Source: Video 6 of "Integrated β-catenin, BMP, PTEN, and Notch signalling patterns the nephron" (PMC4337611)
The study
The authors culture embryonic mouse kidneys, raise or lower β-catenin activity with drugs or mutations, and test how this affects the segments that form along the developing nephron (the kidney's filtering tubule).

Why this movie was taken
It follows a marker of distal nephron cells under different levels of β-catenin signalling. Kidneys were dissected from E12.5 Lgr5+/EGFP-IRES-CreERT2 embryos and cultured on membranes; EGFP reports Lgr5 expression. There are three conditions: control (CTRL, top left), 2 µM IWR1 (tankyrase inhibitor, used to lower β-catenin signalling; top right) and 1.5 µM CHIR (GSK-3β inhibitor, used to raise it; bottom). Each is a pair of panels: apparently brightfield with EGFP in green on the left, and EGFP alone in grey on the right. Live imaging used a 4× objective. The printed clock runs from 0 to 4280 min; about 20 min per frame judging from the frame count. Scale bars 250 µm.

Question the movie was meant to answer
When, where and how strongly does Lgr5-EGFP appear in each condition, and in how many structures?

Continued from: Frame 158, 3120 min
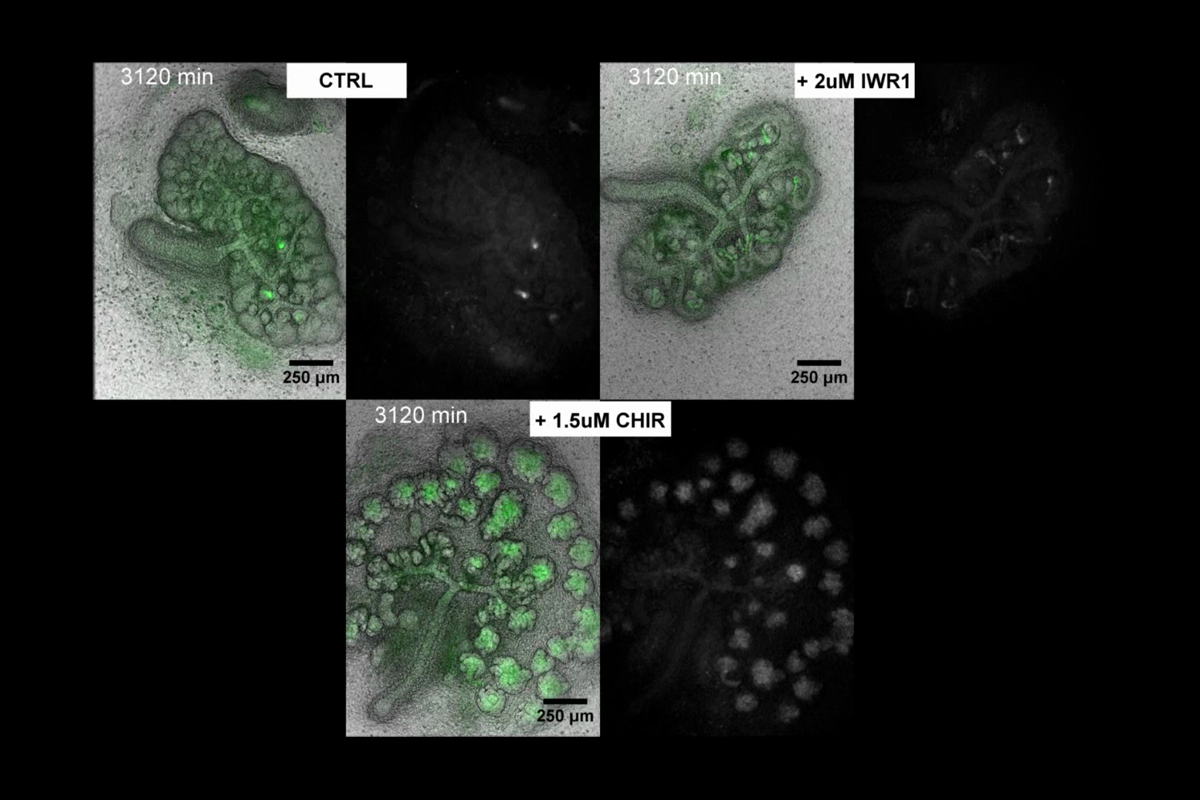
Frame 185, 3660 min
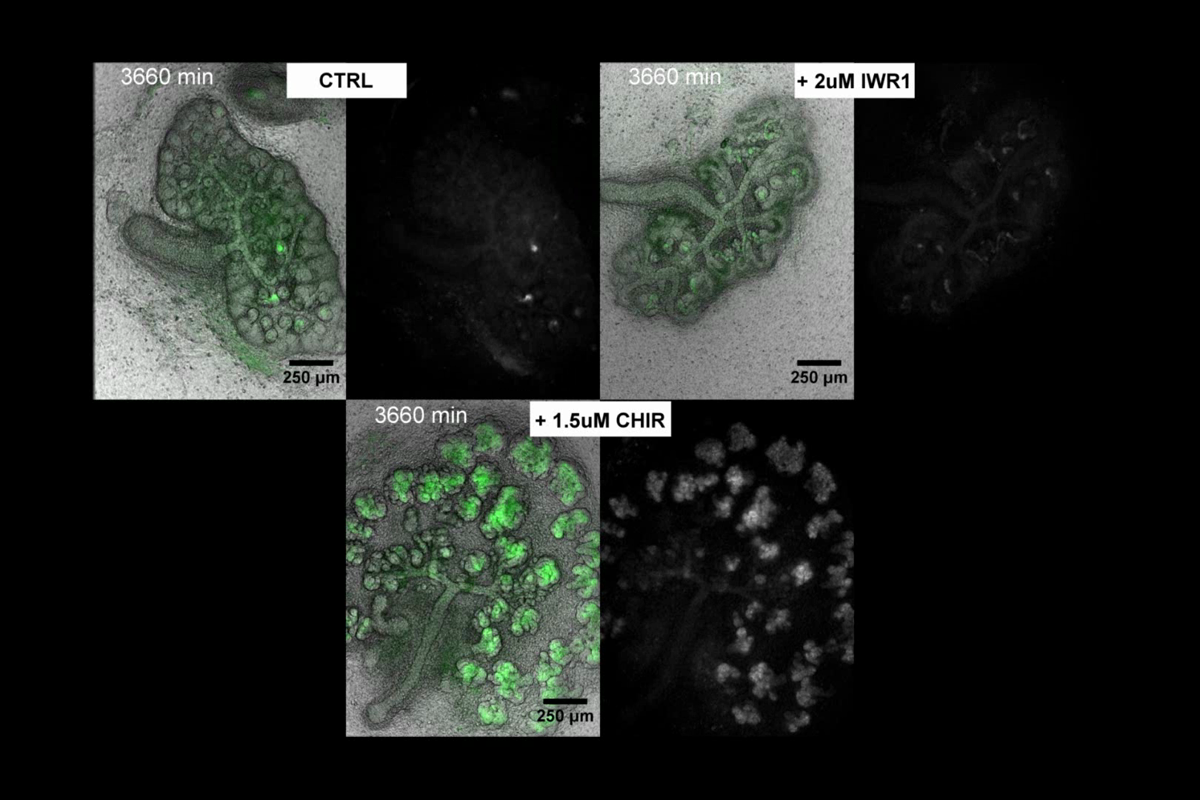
The CHIR nephron bodies keep accumulating Lgr5-EGFP while their epithelium folds further. The compact cauliflower-like bodies open into clusters of separate knobs, with EGFP spread through most of them. Growth without elongation strengthens the idea that these cells lack a working proximal-distal axis, although individual cell identities cannot be read here. Brightening is gradual and uneven. Many bodies beside the bud tips on the weakly labelled side remain dim, perhaps because they formed later or differ in β-catenin response.

Under IWR1, a second set of nephrons is probably acquiring distal identity. About five compact foci, barely visible at 3120 min, brighten beside the inner bud branches, while the older domains near the margin fade into thin loops and wavy lines among convoluted tubules. Tubule lengthening probably spreads the older labelled cells, while some may lower Lgr5 as they mature; focus loss could contribute, but it would not explain new foci rising as old ones dim.

In the control, more rounded bodies, probably young nephrons, become visible within the lobes. The two oldest domains persist, one drawn into a bar with a tail. The third domain brightens within its body, and a fourth rises from faint to clear in a neighbour, each filling only part of it. Most of the other bodies are still dark or barely labelled.

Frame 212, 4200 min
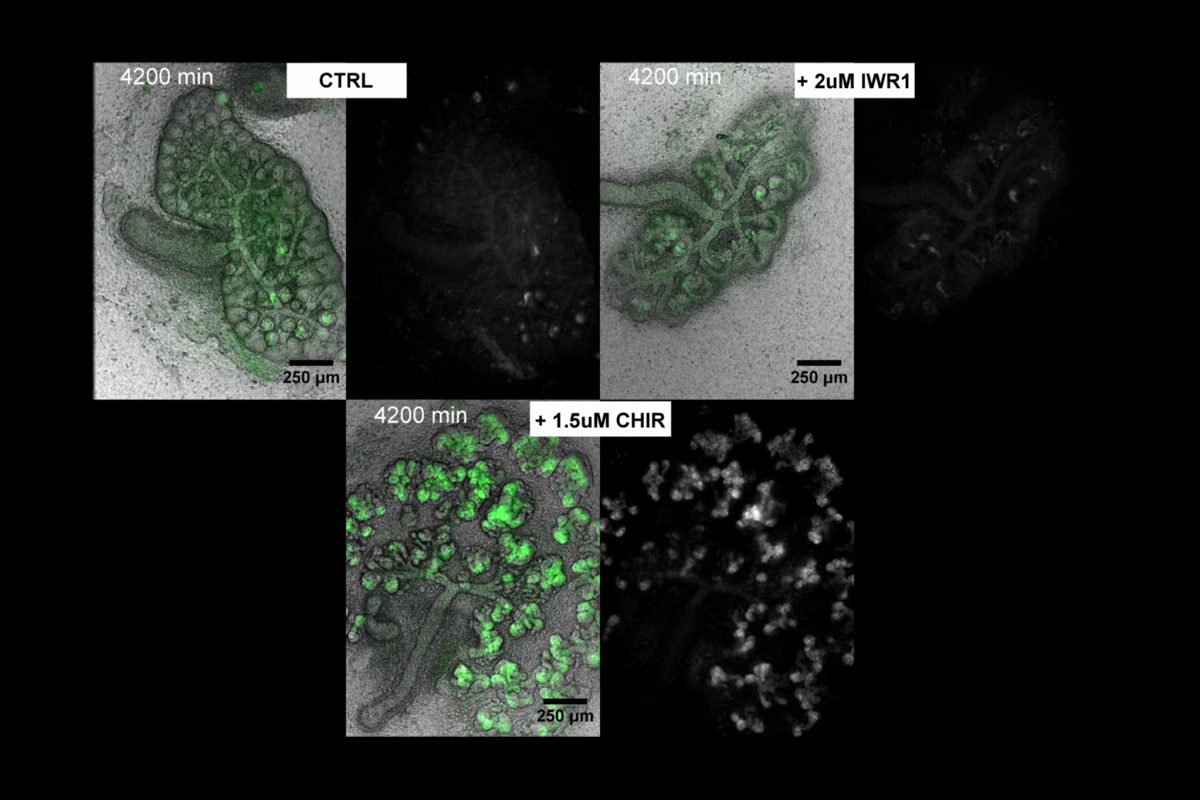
The CHIR nephron bodies keep reshaping and expressing Lgr5-EGFP, but their clusters now loosen into rounded knobs on short, stubby stems. Many knobs look brighter than the stems, so expression is no longer spread evenly. This could be the start of regional differences, though thicker knobs would also look brighter. None has formed a long tubule, so continued epithelial growth still lacks normal nephron elongation. Several bodies beside the weakly labelled bud branches gain signal, and one becomes a short bright rod against a branch, favouring a delayed response there; a few others, including a curved body near the stalk, stay dark.

In the control, a new wave of nephrons acquires distal domains. Several rounded bodies near one pole, dark or barely labelled at 3660 min, each gain a bright patch on part of their epithelium, and another appears at the opposite tip, taking the kidney to about eight domains. Their confinement to part of each body makes Lgr5 expression likelier than autofluorescence. Meanwhile the two oldest dim gradually; their cells are probably lowering Lgr5 or spreading along the tubule, unless they are leaving focus.

Under IWR1, the younger compact foci keep brightening and one becomes the brightest domain in the kidney, while thin, weak arcs persist among the convoluted tubules. Distal identity is therefore passing to successive nephrons with lowered β-catenin activity too.

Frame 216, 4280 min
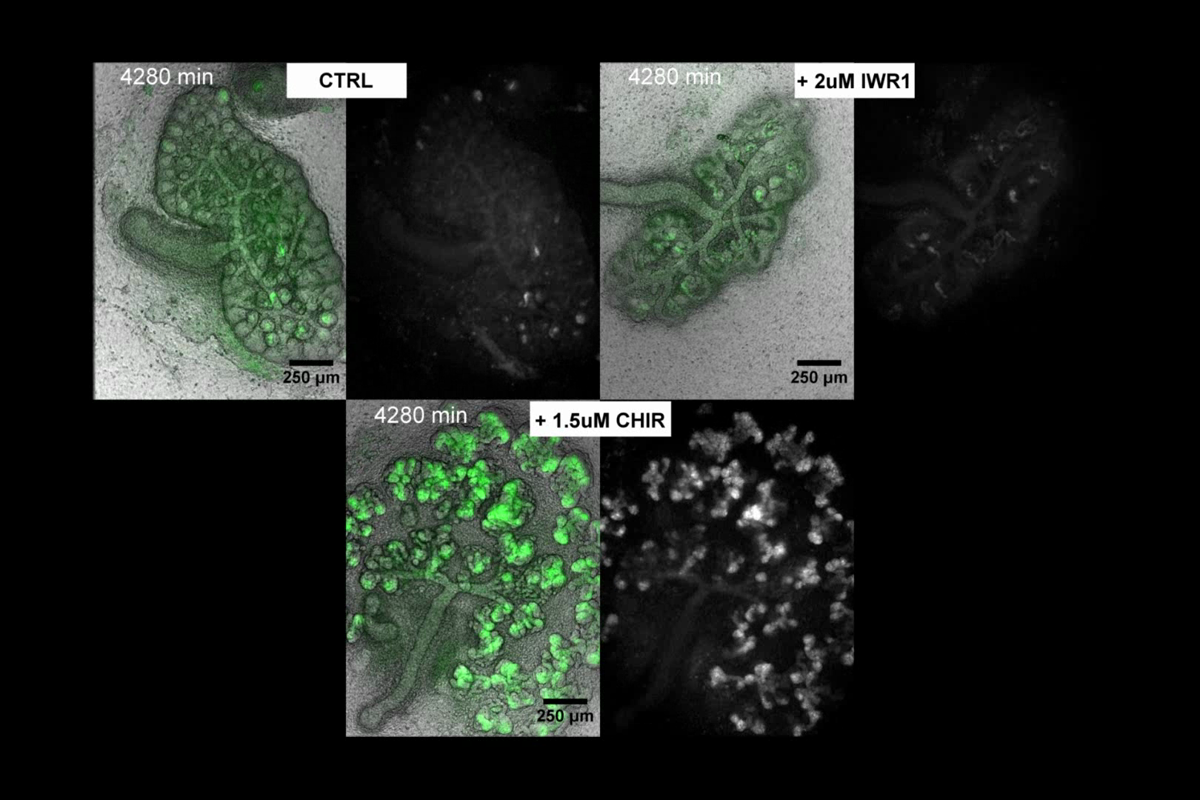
None of the kidneys visibly changes its nephron pattern in these last 80 minutes. EGFP looks slightly stronger in the final frame, but the bud and background haze brighten too, so this is probably imaging variation rather than new Lgr5 expression. Segment identity and tubule shape evidently change over many hours, too slowly to register here.

The kidneys end in distinct states. Under CHIR, dozens of knobbly bodies express Lgr5 strongly through much of their epithelium and still form no long tubules, consistent with high β-catenin activity expanding distal-like identity at the expense of normal patterning. That remains an inference, because no proximal marker is shown. In control and IWR1 kidneys, Lgr5 stays in small patches: about eight in the control, mostly in rounded young nephrons around the two older domains, and about half a dozen compact foci plus thin older arcs under IWR1. Lgr5 therefore marks a passing stage that each new nephron enters in turn. IWR1 neither abolished Lgr5 nor prevented tubule growth, and with one explant per condition and unequal starting maturity, its earlier onset cannot be assigned to the drug.

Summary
The ureteric bud branches into mesenchyme, whose progenitors form nephrons that then acquire segment identities. β-catenin helps drive both steps in other work. At 0 min no kidney shows a patterned Lgr5 domain. By 560 min all have flattened and their buds are branching. The IWR1 kidney probably starts first, with small foci from about 600 min that reach about eight by 2040 min, then become thin arcs as tubules lengthen. The control follows with one domain from about 1360 min and a second from about 1660 min. From about 3000 min both kidneys add compact domains in younger nephrons while the oldest fade, so Lgr5 passes from nephron to nephron; control kidneys in a companion movie show the same turnover. Under CHIR, many rounded bodies, probably nephrons, condense around the periphery from about 880 min without EGFP. They switch on Lgr5 from about 2160–2300 min, in several as a patch facing the bud, and EGFP then spreads through most of each body and brightens while they become knobbly clusters without long tubules. The bud branches little. High β-catenin activity probably drives widespread nephron induction, then broad distal-like identity in place of ordered segments.

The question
Largely answered for these three explants. Lgr5-EGFP appears at about 600 min under IWR1, 1360 min in control and 2160–2300 min under CHIR. In IWR1 and control nephrons it stays in small patches between bud branches: about eight under IWR1 at 2040 min, later joined by about half a dozen younger ones, and two in control at 2040 min rising to about eight by 4200 min. Under CHIR it spreads through most of about thirty bodies; the count is a minimum because tissue leaves the field. Total signal there ends tens of times higher than in control, mainly because so much more tissue is labelled: control domains were as bright as the CHIR bodies until about 3100 min, and only late CHIR bodies outshine them. The CHIR difference in extent is clear. Onset order and the control–IWR1 difference are not attributable to treatment, with one explant each, unequal starting maturity and no proximal marker. In a companion movie of other kidneys, the podocyte marker Wt1 is strong in many IWR1 nephrons and largely missing from the CHIR bodies, which supports a distal shift under CHIR. Stabilised β-catenin in mice instead blocked all mature segments (PMC6828815), so distal-like need not mean a functional distal tubule.

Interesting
First, CHIR bodies condense away from bud tips while the bud gains few branches. Premature differentiation may use up the progenitors that supply GDNF. In a companion movie, CHIR bodies come from the Six2 lineage and Six2-GFP is nearly gone by about 1200 min while control keeps it, which supports progenitor loss. I am fairly sure of that, less of the link to branching. GDNF measurement and rescue would test it.

Second, CHIR bodies stay without visible EGFP for about 1000 min or more after condensing, and then several light up first on the side facing the bud. Lgr5 may need a later competence state or a bud-derived signal, rather than β-catenin activity alone; slow EGFP accumulation could contribute. Confidence is moderate. Adding or withdrawing CHIR at set times, with and without the bud, with Lgr5 in situ hybridisation and a β-catenin reporter, would separate these.

Third, late CHIR knobs look brighter than their stems, so some regional identity may survive or re-emerge. Confidence is low, because thicker knobs would also look brighter. Confocal imaging with Jag1, WT1 and other segment markers, normalised to a uniform membrane label, would test it.

